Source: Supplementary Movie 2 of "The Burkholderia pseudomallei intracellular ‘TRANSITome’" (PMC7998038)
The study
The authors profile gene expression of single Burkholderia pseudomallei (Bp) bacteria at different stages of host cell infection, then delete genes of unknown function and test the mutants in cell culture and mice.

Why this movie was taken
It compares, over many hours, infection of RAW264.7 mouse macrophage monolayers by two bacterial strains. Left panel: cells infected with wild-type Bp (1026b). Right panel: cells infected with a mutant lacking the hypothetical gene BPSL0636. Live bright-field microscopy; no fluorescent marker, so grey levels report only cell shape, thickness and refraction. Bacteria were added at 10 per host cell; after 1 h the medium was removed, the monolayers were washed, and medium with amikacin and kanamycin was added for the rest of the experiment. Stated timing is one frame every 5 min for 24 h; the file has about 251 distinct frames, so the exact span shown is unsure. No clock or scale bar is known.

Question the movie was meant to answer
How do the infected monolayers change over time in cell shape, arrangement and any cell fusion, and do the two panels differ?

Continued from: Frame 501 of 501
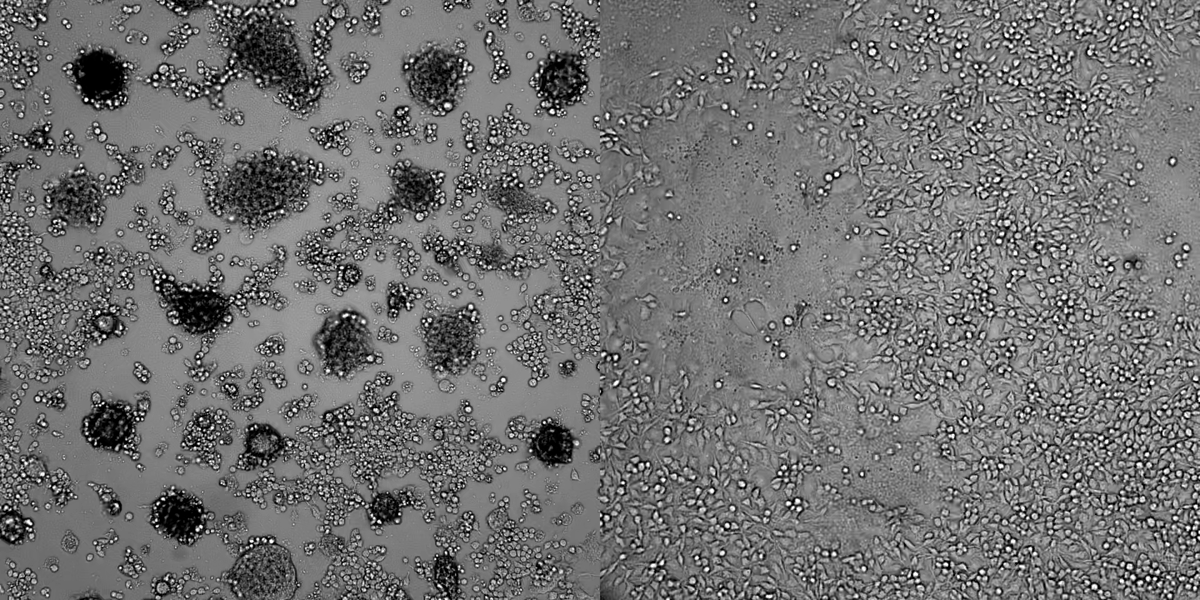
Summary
*B. pseudomallei* turns macrophages into its replication and spreading compartment. In other work it escapes the phagosome, multiplies in the cytosol and fuses host membranes with its type VI system (PMC6335564), so it spreads without meeting antibiotic. All 501 frames differ, which does not fit both 5 min per frame and 24 h; I therefore order events by frame. If the file spans 24 h, one frame is about 2.9 min.

In the wild-type-infected monolayer, probable fusion foci appear by frame 65 and grow at their edges through frame 193, while bare substrate opens between islands of unfused cells. Dark bodies collect in the giant cells. Around frame 257 the foci thicken, and from about 262 to 303 many tear free and contract; others follow until about 430. Many masses then develop a taut rim and lose it within one or two frames, the first at about 373, probably by lysis.

Macrophages given the mutant stay separate until a small stippled patch emerges at about frame 301, clear by 361. It widens to near the end without compacting, and at least three further foci appear from about 377 onward: in the upper left corner, at the far right edge and among the lower cells.

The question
The movie answers partly. Wild-type-infected macrophages go from a packed layer (frame 1) to flat giant cells (193), to contracting masses (289) and to coarse remnants among rounded, unfused islands (425, 501). The panels differ clearly: when wild-type foci already collapse (289), the mutant-infected layer is still essentially individual cells, and by 501 flat regions cover about a quarter of its field in roughly four foci, none compacted. Loss of BPSL0636 therefore goes with later, rarer fusion, not its absence. The mutant-infected layer began sparser, or was imaged at another magnification. Sparseness alone probably does not prevent fusion: in Supplementary Movie 6 a sparse, spread monolayer given a different mutant (BPSS1818) already fuses broadly by frame 161. The same wild-type recording serves both movies, so there is one wild-type field; bacteria and nuclei are unresolved, and no complemented strain or uninfected control is shown here.

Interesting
First, giant cells contract abruptly after long, slow growth, and one continued after its strand to a neighbour broke. Tension across shared cytoplasm may overcome weakening adhesions. The contraction is clear, its cause moderately likely. Blebbistatin or a ROCK inhibitor, with actin and paxillin reporters, would test it.

Second, at least five collapsed giant cells lose their rim within one or two frames, long after contracting; one first visibly clears and rounds. So sudden a change suggests osmotic lysis, perhaps pyroptotic. I am fairly sure of rupture and unsure of pathway. Propidium iodide imaging, LDH release and gasdermin D-deficient macrophages would test it.

Third, the mutant's main syncytium becomes large yet stays flat for the last 140 frames or more, and instead opens sharp-edged windows late on. BPSS1818-infected giant cells in Movie 6 also stay spread with rounded openings, so flatness need not be specific to BPSL0636: firmer adhesion of a sparse, spread layer could explain it, as could a focus that is simply young. My confidence is low. Density-matched, complemented infections with fluorescent bacteria and labelled nuclei could separate uptake, replication, focus number, growth rate and time from first fusion to collapse.

